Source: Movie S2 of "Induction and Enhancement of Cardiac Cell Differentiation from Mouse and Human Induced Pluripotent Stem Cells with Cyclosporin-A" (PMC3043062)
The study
The authors co-culture clumps of human induced pluripotent stem (iPS) cells on END-2 cells, a mouse visceral endoderm-like line, to direct them towards heart muscle, and test what the drug cyclosporin-A does when added during differentiation. The human line is 253G1 (made without c-Myc) unless stated otherwise.

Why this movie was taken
It is part of the characterisation of the colonies obtained from cultures given cyclosporin-A (3 µg/mL, from day 8 of co-culture). Colonies were cut out mechanically, gently dissociated with trypsin-EDTA and replated on gelatin-coated dishes. One replated colony is filmed live in a single panel by transmitted light, with no fluorescent marker; the same colony was later fixed and stained for another figure. Frame interval, playback speed and time since replating are not given, and there is no clock or scale bar in the frames.

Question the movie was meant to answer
What, if any, activity does the colony show after being isolated and replated, where in it, and with what timing?

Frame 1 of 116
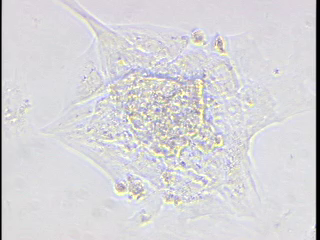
The replated colony has survived trypsin and re-anchored to gelatin: a dense, granular core of piled-up cells sits within a skirt of thin, spread cells whose edges arc between a few adhesion points and draw out into tapering processes, as expected of a cell sheet under its own tension. The few rounded, refractile cells around the skirt are probably dying or poorly attached after dissociation.

Cyclosporin-A binds cyclophilins; the resulting complex inhibits calcineurin and so NFAT signalling, and the drug also acts on mitochondrial cyclophilin D. Its heart-promoting effect may not run through NFAT, because in mouse mesoderm cells another calcineurin inhibitor and an NFAT inhibitor are reported not to reproduce it (reviewed in PMC4309530). Whether it favoured heart muscle here cannot be read from shape: without a marker, the core could be cardiomyocytes, progenitors or another lineage, and the skirt fibroblast-like or muscle cells.

Function is the test. In immature cardiomyocytes generally, spontaneous depolarisation opens calcium channels, the sarcoplasmic reticulum adds calcium, and troponin lets myosin pull on actin; gap junctions carry the impulse from cell to cell. A working colony should therefore shorten and relax repeatedly without outside pacing, together if well coupled, in separate patches if not. Whether this colony is at rest or mid-contraction cannot be told from one frame.

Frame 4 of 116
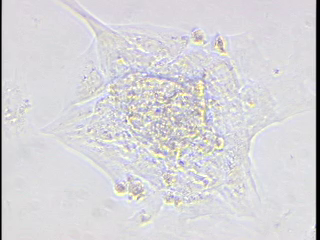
The core of the colony lengthens and spreads, so the recording probably opens while muscle is letting go of an earlier contraction. Its area grows by about 1.5% over three frames, fastest between frames 2 and 3. The lower border and the border facing the broad skirt both move outward, carrying the bleb-like cell with them, and the packed interior opens up.

The skirt moves too. Its concave free edge and the rounded cells near the core's upper corner shift away from the core, as expected if a pull on them is being released, while the far tips of the tapering processes stay put. Because different parts move outward in different directions, stage drift or a focus change cannot explain it.

The change is too quick for crawling or slow actomyosin remodelling if the movie runs near real time. Falling calcium in cells that have just twitched is a likely cause, since troponin would again keep myosin off actin. No shortening has been seen yet, so a return to a smaller shape is needed to show a beat.

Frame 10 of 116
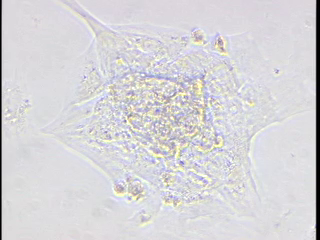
The core of the colony settles rather than contracting again. Its area stays constant from frame 4 to 10, but the whole core slides back as one body: the border facing the broad skirt and its bleb-like cell move inward while the opposite side moves outward. The movement fades smoothly and has almost stopped by frame 9 or 10.

The skirt beside the bleb-like cell lengthens by 2 to 3% during the same frames. This suggests that this part of the skirt had been holding the already relaxed core off centre and is now letting go, either as muscle cells there relax late or as a compressed sheet recoils. The skirt on the opposite side loses its remaining stretch.

The colony therefore appears to reach rest here, with forces across it in balance. A movement without area change is not a twitch of the core, so its source lies more probably in the surrounding sheet. Whether any active shortening follows is still open.

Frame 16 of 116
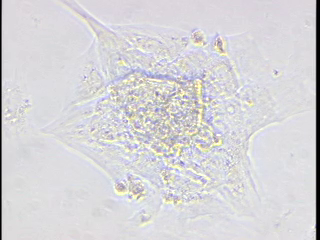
The core of the colony now contracts clearly. It rests from frame 10 to 15, then loses about 3.5% of its area within one frame interval at frame 16. Its side borders and lower border move inward together, the cleft beside the lower lobe shortens, the granular interior packs tighter, and the rim sharpens, as expected if the mass shortens and thickens. Movement on several sides at once suggests many coupled cells pulling together, probably through calcium-activated actin and myosin with gap junctions spreading the impulse. A single cell's twitch would be unlikely to do this.

The skirt responds differently on its two sides. Toward the tapering tip it is stretched by nearly 2%, as a passive sheet pulled by the core should be. Beside the bleb-like cell it shortens by about 3%, almost as much as the core. A sheet merely pulled would lengthen or move without strain, so this part probably contains contracting cells too. The concave free edge and the paired rounded cells are drawn toward the core while the far tips hold.

Relaxation after this shortening is still needed to show a full beat.

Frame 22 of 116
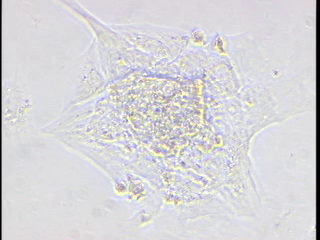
The core of the colony now relaxes, which completes the shortening and lengthening that a beat requires. Its area recovers from about 3.5% below rest at frame 16 to 1.4% below by frame 21, changing in every frame, and then pauses at frame 22. The lower border moves back outward and the packed interior opens up. This probably reflects calcium being pumped back into the sarcoplasmic reticulum and out of the cell, so that troponin again blocks myosin from actin.

The skirt does not simply follow. Beside the bleb-like cell it shortens a little more until about frame 18 and is still about 3% short at frame 22, when the core has recovered more than half. Cells there are probably contracting and relaxing later than the core. Toward the tapering tip the skirt stays stretched, as a passive load would while tension remains. The concave free edge and paired rounded cells have begun to move back.

Relaxation is therefore incomplete and out of step between regions. Whether the beat recurs is still open.

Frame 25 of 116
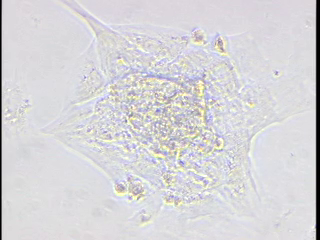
The core of the colony completes its lengthening in a second stage: after the pause around frames 21 and 22 it regains its resting area by frame 24. The border facing the broad skirt moves outward with the bleb-like cell, the bright rim softens as the piled-up edge becomes less steep, and the concave free edge moves away from the core.

The skirt beside the bleb-like cell remains about 2% short at frame 25, and the whole core sits displaced toward it. This part of the skirt is probably still pulling while the core has let go, so the tension across the colony is briefly unbalanced. The stretch on the opposite side is falling.

Lengthening of the core has taken about eight frames, against one for shortening. That asymmetry fits cardiomyocytes in general, where calcium release is fast and its removal by SERCA and the sodium–calcium exchanger is slower. In sheets of human iPS-derived cardiomyocytes, relaxation likewise has a fast and a slow phase (PMC7511828), although here the two stages could also come from different regions relaxing at different times. A second contraction is still needed to show rhythm.

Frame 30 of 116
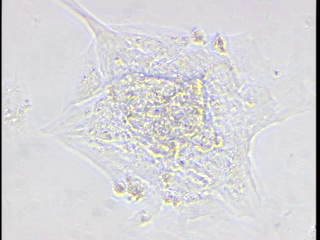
The core of the colony is already relaxed and now slides back to its balanced position, with no second contraction yet. Its area does not change from frame 25 to 30, but it moves smoothly as one body: the border facing the broad skirt and the bleb-like cell move inward, while the opposite upper side and a skirt granule beyond it move outward, away from the core's centre. The paired rounded cells move away from the core as well.

The skirt beside the bleb-like cell lengthens from about 2% short back to its resting length over the same frames. Its late release best explains the slide: while it stayed short it held the core toward itself, and as it lets go the stretched opposite side draws the core back. This is the same movement seen from frame 4 to 10, so the beginning of the recording was probably the end of an earlier beat.

The movement belongs to late relaxation and does not show one region activating first. Whether the contraction recurs remains to be seen.

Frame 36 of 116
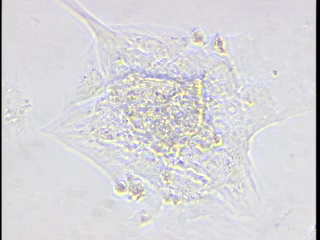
The core of the colony contracts a second time, so the activity is recurrent: these cells shorten, relax and shorten again with no external pacing described. After true rest from about frame 31 to 35, the core loses about 2.4% of its area within one frame interval at frame 36. Its lower border rises, the cleft beside the lobe shortens, and the border facing the broad skirt moves inward while the granular interior packs tighter, much as at frame 16. The same borders moving together again suggests the same coupled group of cells is being recruited, probably by a pacemaking region whose impulse spreads through gap junctions.

The skirt again splits in two. Beside the bleb-like cell it shortens by about 2%, as active tissue would, while toward the tapering tip it is stretched by 1 to 2%, as a passive load would be. The concave edge and paired rounded cells are drawn toward the core while the far tips hold.

The two shortenings begin about 20 frames apart. One interval cannot establish regularity, nor give a rate without playback speed; a third contraction near frame 56 would support steady pacing. Spontaneous beating now strongly favours cardiomyocytes, though their identity still needs markers.

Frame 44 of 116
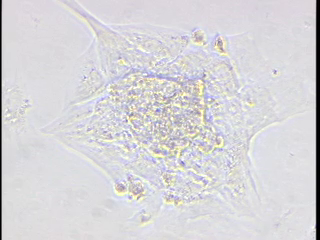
The core of the colony finishes its second contraction and then relaxes. Shortening is deepest at frame 37, at about 3.3% of the core's area, close to the first beat. The cells then lengthen in every frame to about 1.7% below rest by frame 41, almost pause until frame 43, and lengthen again at frame 44. The lower border moves back outward, the cleft lengthens, and the rim softens as the packed mass spreads.

Both beats therefore show abrupt shortening and a two-stage relaxation. Slower calcium removal by SERCA and the sodium–calcium exchanger, cross-bridge detachment and elastic recoil probably all contribute, though none is measured.

The skirt beside the bleb-like cell again lags: it is most shortened at about frame 38 and still about 3% short at frame 44, when the core has recovered most of its area. Late-relaxing muscle cells there are the likeliest reason. The concave edge has begun to move outward and the stretched opposite side is recoiling. Regular timing still needs a third contraction.

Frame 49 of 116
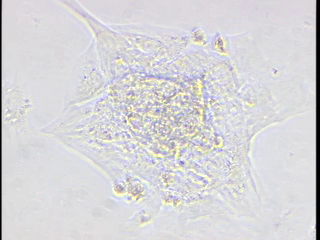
The core of the colony completes its second relaxation, regaining resting area at frame 45, and then slides back into place without changing size. From frame 45 to 49 the border facing the broad skirt and the bleb-like cell move inward, while the opposite side of the core, a skirt granule beyond it and the paired rounded cells near the lower border move outward. The motion fades by frame 49.

The skirt beside the bleb-like cell lengthens from about 3% short to rest over these frames, about four frames behind the core. The same slide, at the same point after shortening, followed the first beat. Its repetition supports late relaxation of this part of the skirt over early activation of the core: while it stays short it holds the whole colony toward itself. Slower calcium removal, or a later arrival of the impulse there, could cause the delay, but neither is measured.

No third contraction has begun. The cells are probably entering diastole, when slow pacemaker depolarisation would normally build toward the next beat.

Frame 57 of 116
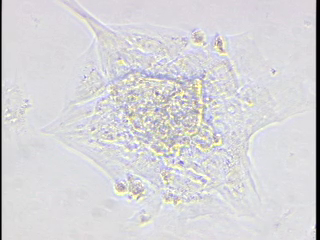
The core of the colony contracts a third time, close to the predicted moment, so its beating now looks rhythmic. After real rest from frame 49 through 56, the core loses about 3.3% of its area within one frame interval at frame 57. Its lower border rises, the cleft beside the lobe shortens, the bleb-like cell and the border beside it move inward, and the upper rim sharpens as the mass thickens.

The contractions began about 20 and 21 frames apart. This fits a stable pacemaker: in immature cardiomyocytes generally, the funny current and spontaneous calcium release bring the membrane to threshold, though neither is measured here. The depth matches the first two beats, so the same coupled cells probably fire each time.

The skirt beside the bleb-like cell shortens in the same interval, by about 2.5%. A round, vacuole-like body in it travels farther toward the core than the core's own border does, which a sheet simply dragged by that border would not allow. The skirt toward the tapering tip is stretched by about 2%, as a passive load would be. The absolute rate remains unknown.

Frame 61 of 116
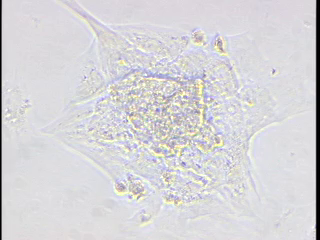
The core of the colony relaxes from its third contraction, so the contraction–relaxation sequence has now appeared three times. Its cells lengthen in every frame from frame 59, and by frame 61 the core has regained about half the area it lost. The lower border and lobe edge move down, granules inside the core spread, and the skirt ridge below the core is pushed back as the pull on it slackens.

The skirt beside the bleb-like cell has not begun to let go: it is about 3.6% short, slightly more than at frame 57. Core and skirt therefore start shortening together but do not relax together, probably because cells in this part of the skirt stay contracted longer. The free edge and paired rounded cells have recoiled only slightly, which fits that remaining pull.

Half-recovery in about three frames still contrasts with the one-interval shortening. Slower calcium removal and cross-bridge detachment probably explain the difference, though calcium is not measured here. If pacing stays steady, the next contraction should begin near frame 77.

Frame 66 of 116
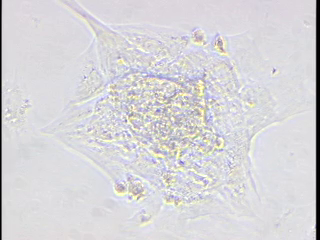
The core of the colony pauses in its relaxation and then completes it. Its area hardly changes from frame 62 to 64, at about 1.4% below rest, and returns to rest by frame 66. The taut, straight upper border bows into a softer arch, the border facing the broad skirt moves outward and its bright rim fades, and the cleft beside the lobe opens longer.

The skirt's concave free edge now moves away from the core while the far tips hold. The skirt beside the bleb-like cell shortens less than before but is still about 2% short, and the core is displaced toward it. The stretched skirt on the opposite side has nearly returned to its resting length, as elastic tissue would.

All three beats share this course: about half the lengthening comes in the first four or five frames, then a pause, then the rest at 7 to 9 frames. Such repeatability suggests a fixed order of events, either fast and slow calcium removal in the same cells or different regions relaxing in turn; neither is measured. No fourth contraction has begun.

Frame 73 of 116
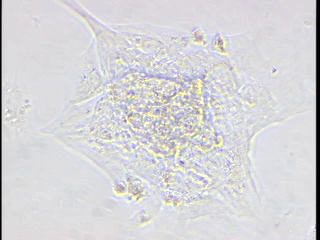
The core of the colony passes from late relaxation into rest, with no fourth contraction by frame 73. Its area stays at the resting value throughout, but from frame 66 to about 69 the whole core slides back into place: the border facing the broad skirt and its bleb-like cell move inward and the opposite side moves outward. It then almost stops.

The skirt beside the bleb-like cell loses its remaining shortening, about 2%, during the slide and is close to rest by frame 70. The paired rounded cells near the lower border move away from the core in step with it. The slide has now followed every beat at the same point, as expected if this part of the skirt always relaxes last and its release lets the colony recentre. A separate weak beat is unlikely, because no region shortens anew.

The cells are probably in diastole, with cytosolic calcium low and pacemaker depolarisation building, though neither is measured. A contraction near frame 77 remains the test of regular pacing.

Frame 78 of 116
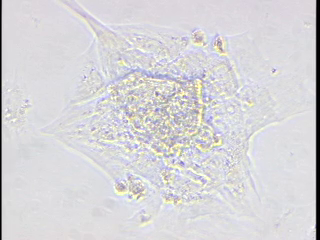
The core of the colony contracts a fourth time, as predicted, which makes regular self-paced beating the best reading. It rests through frame 76, probably in diastole, then pulls in at frame 77, already losing about 2% of its area, and reaches full shortening of 3.3% at frame 78. The lower border rises, the cleft shortens, the border facing the broad skirt and the bleb-like cell move inward, and the upper rim sharpens as the granular mass packs and thickens.

Onsets now lie about 20, 21 and 20 frames apart. Such steadiness fits one dominant pacemaker region driving cells coupled by gap junctions, though neither is shown directly. Frame 77 catches the contraction part-way: the lower border has made about three quarters of its travel, the upper skirt on the tapering-tip side only about a third. Frame 36 caught a similar order. The lower core may lead, but a mechanical delay in the outer sheet would look the same.

The skirt beside the bleb-like cell shortens with the core, by about 3% at frame 78, while the skirt toward the tapering tip is stretched. Beats per minute remain unknown without playback speed.

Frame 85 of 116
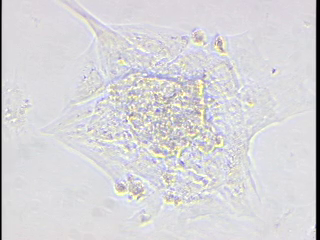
The core of the colony relaxes from its fourth contraction along the same course as before. Its cells begin lengthening by frame 79 and regain nearly half the lost area by frame 81; the core then pauses at about 1.7% below rest until frame 84 and lengthens again at frame 85. The lower border moves outward, the cleft beside the lobe lengthens, and the upper rim softens as the granular mass spreads.

The skirt beside the bleb-like cell keeps shortening until about frame 81, to nearly 4%, and is still over 3% short at frame 85. It has lagged the core in every beat so far, which suggests a lasting difference in its cells or coupling. The skirt toward the tapering tip gives up its stretch gradually, as elastic tissue would, and the concave free edge begins to recoil.

The timing of both relaxation stages matches earlier beats, and the depth of shortening has not fallen, so calcium handling and cross-bridge detachment are probably consistent, with no dropped or weakened beat. If pacing holds, the fifth contraction should begin near frame 97.

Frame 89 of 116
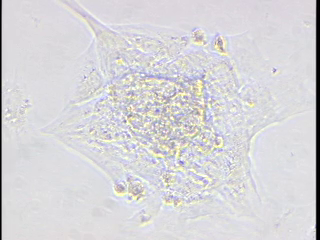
The core of the colony finishes relaxing from its fourth contraction, regaining its resting area by frame 86, and then slides back into place at constant size. The bleb-like cell and the border beside it move inward and their bright rim fades, while the opposite side of the core, the skirt granule beyond it and the paired rounded cells near the lower border move outward. The motion continues to frame 89.

The skirt beside the bleb-like cell lengthens steadily from over 3% short at frame 85 to under 1% at frame 89. As after the earlier beats, the release of this late part and the recentring of the core run together, so the first probably drives the second. No region shortens anew, so this is not an independently active patch firing between beats.

The cells are probably entering diastole, with calcium low, although this is not measured.

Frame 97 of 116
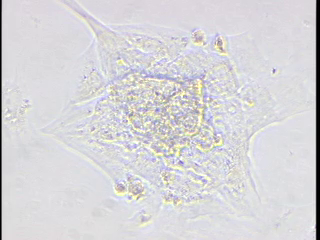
The core of the colony contracts a fifth time after real rest, so its self-paced beating holds across four intervals. Its area stays within a fraction of a percent of rest from frame 89 through 96, probably in diastole, then falls by about 2.5% within one frame interval at frame 97. The lower border rises, the cleft beside the lobe shortens and the upper rim sharpens. The border facing the broad skirt moves inward, and a rounded fold stands out inside it as the mass bunches and thickens.

Onsets are now about 20, 21, 20 and 20 frames apart, as regular as one frame allows. A single dominant pacemaker region remains the likeliest driver, with the same coupled cells probably recruited each time. The lower border has again covered more of its travel in this first frame than the upper skirt on the tapering-tip side.

The skirt beside the bleb-like cell shortens by about 2% and probably contracts with the core, while the skirt toward the tapering tip is stretched as a passive load. The free edge shifts toward the core and the far tips hold.

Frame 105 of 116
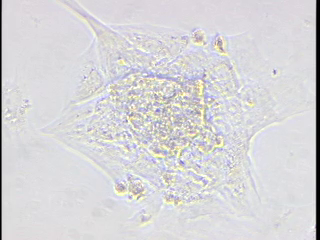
The core of the colony completes its fifth contraction and relaxes along the same course as before. Shortening is deepest at frame 98, about 3.6% of its area, so no beat has visibly weakened. The cells then lengthen steadily to about half-recovery by frame 101, nearly pause around frames 102 to 104, and lengthen again at frame 105. The lower border moves outward, the cleft beside the lobe lengthens, the upper rim softens, and the rounded fold raised at frame 97 disappears as the bunched mass spreads.

The skirt beside the bleb-like cell is most shortened at frames 99 to 101 and is still over 3% short at frame 105, when the core is nearly back to rest. The two therefore contract together but relax in sequence, core first. The concave free edge and paired rounded cells have recoiled only part-way, as expected while that part still pulls.

Calcium removal and cross-bridge detachment probably follow much the same course in every beat, though neither is measured. At this pace the sixth contraction would be due around frame 117, so it may fall just after the recording ends.

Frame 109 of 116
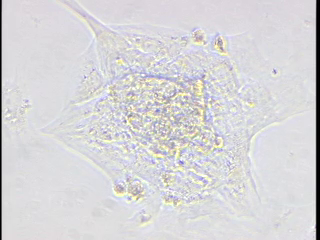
The core of the colony finishes relaxing from its fifth contraction, with its area back at rest by frame 106, and then slides into its balanced position with no sixth contraction yet. The bleb-like cell and the border beside it move inward, and the rim on that side broadens and softens. The opposite side of the core, the skirt granule beyond it and the paired rounded cells near the lower border move outward, while the far tips hold.

The skirt beside the bleb-like cell lengthens from over 3% short to under 1% over these frames. The recentring has now followed all five contractions, about 9 to 13 frames after onset and always with the release of this same part. A fixed region that relaxes about four frames after the core explains it better than passive tethering alone, because the region also shortens at each onset.

Cytosolic calcium is probably low and pacemaker depolarisation building toward the next beat, though neither is measured.

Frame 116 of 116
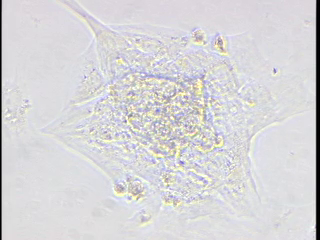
The core of the colony stays at rest through the last frame, probably in diastole, with its borders, cleft, bleb-like cell and skirt showing no coordinated movement. The recording ends about 19 frames after the fifth onset, just before the next contraction was due at about frame 117, so its absence is not a missed beat.

Each cycle therefore has an abrupt shortening within one or two frames, a two-stage relaxation of the core over 8 to 9 frames, a slide back into place until about frame 13 of the cycle, and about 7 frames of rest. In cardiomyocytes generally, low cytosolic calcium keeps actin and myosin apart during rest while pacemaker currents bring the membrane to threshold; neither is measured here.

Overall, the isolated colony beats spontaneously and regularly, five times at intervals of 20 to 21 frames, with a steady shortening of about 3.3 to 3.6% of the core's area. The core and the skirt beside the bleb-like cell start together, but that skirt relaxes about four frames later; the skirt toward the tapering tip is only stretched. This strongly favours working cardiomyocytes, pending markers, but without an untreated colony it cannot show what cyclosporin-A contributed, and the absolute rate remains unknown.

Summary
The replated colony is a piled-up core of cells, probably cardiomyocytes, anchored through a thin, spread skirt. The recording opens at the end of a relaxation and reaches rest by about frame 10. The core then shortens and thickens abruptly five times, with onsets at frames 16, 36, 57, 77 and 97. Each time its area falls by about 3.3 to 3.6% within one or two frames, its borders pull in, its granular interior packs tighter and its rim sharpens. It regains about half of this within four to five frames, nearly pauses, and recovers fully by 8 to 9 frames (for example 16–24 and 57–66). The whole core then slides back into place at constant size, and about 7 frames of rest follow. The recording ends at rest at frame 116.

In cardiomyocytes generally, a pacemaker depolarisation spreads through gap junctions, calcium activates actin and myosin, and slower calcium removal lets the cells relax. The movie fits this sequence but measures none of these steps. In the paper's separate calcium movie, Fluo-8 signal in a dissociated beating colony rises nearly together across the colony within one to two frames and falls more slowly, which supports it.

The skirt is not uniform. Toward the tapering tip it is stretched by about 2% at each beat and recoils, as a passive load would. Beside the bleb-like cell it shortens as much as the core and relaxes about four frames later, so it probably contains contracting cells.

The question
The colony beats spontaneously after isolation and replating. The movie answers this clearly for activity. For place, the dense core contracts as one unit, and the skirt beside the bleb-like cell shortens with it; the skirt toward the tapering tip appears to be moved by the core. Timing is answered in frames: five contractions, 20 to 21 frames apart, with steady depth. Comparing frames 56 and 58 best shows the relaxed and contracted states. The rate in beats per minute cannot be read. Where each beat starts is only hinted at: in frames 36, 77 and 97, caught part-way, the lower core is ahead of the upper skirt on the tapering-tip side. Cardiomyocyte identity needs markers, and cyclosporin-A's effect needs untreated colonies.

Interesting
1. The skirt beside the bleb-like cell shortens with the core but stays short after the core has relaxed, pulling the whole colony toward itself until about 13 frames after onset. A vacuole-like body there travels farther inward than the core border, so dragging alone is unlikely. The movement is fairly sure; the cause, probably thin cardiomyocytes with slower calcium removal or later activation, is a guess. Fast calcium imaging across core and skirt, followed by troponin staining of the same cells, would test it.

2. The outlying granule, beyond the obvious skirt, shifts slightly toward the colony at every onset (compare frames 56 and 57), on top of a slow drift. Very thin cell extensions may carry force that far, but a loose granule moved by fluid would look similar. Membrane labelling and beads in a soft gel would separate these.

3. Relaxation of the core comes in two stages with a pause between them. Sheets of human iPS-derived cardiomyocytes also relax in a fast and a slow phase, which has been related to SERCA and the sodium–calcium exchanger (PMC7511828). Here the stages could equally reflect regions relaxing in turn. High-speed filming with a calcium dye, with and without partial SERCA inhibition, would test it.

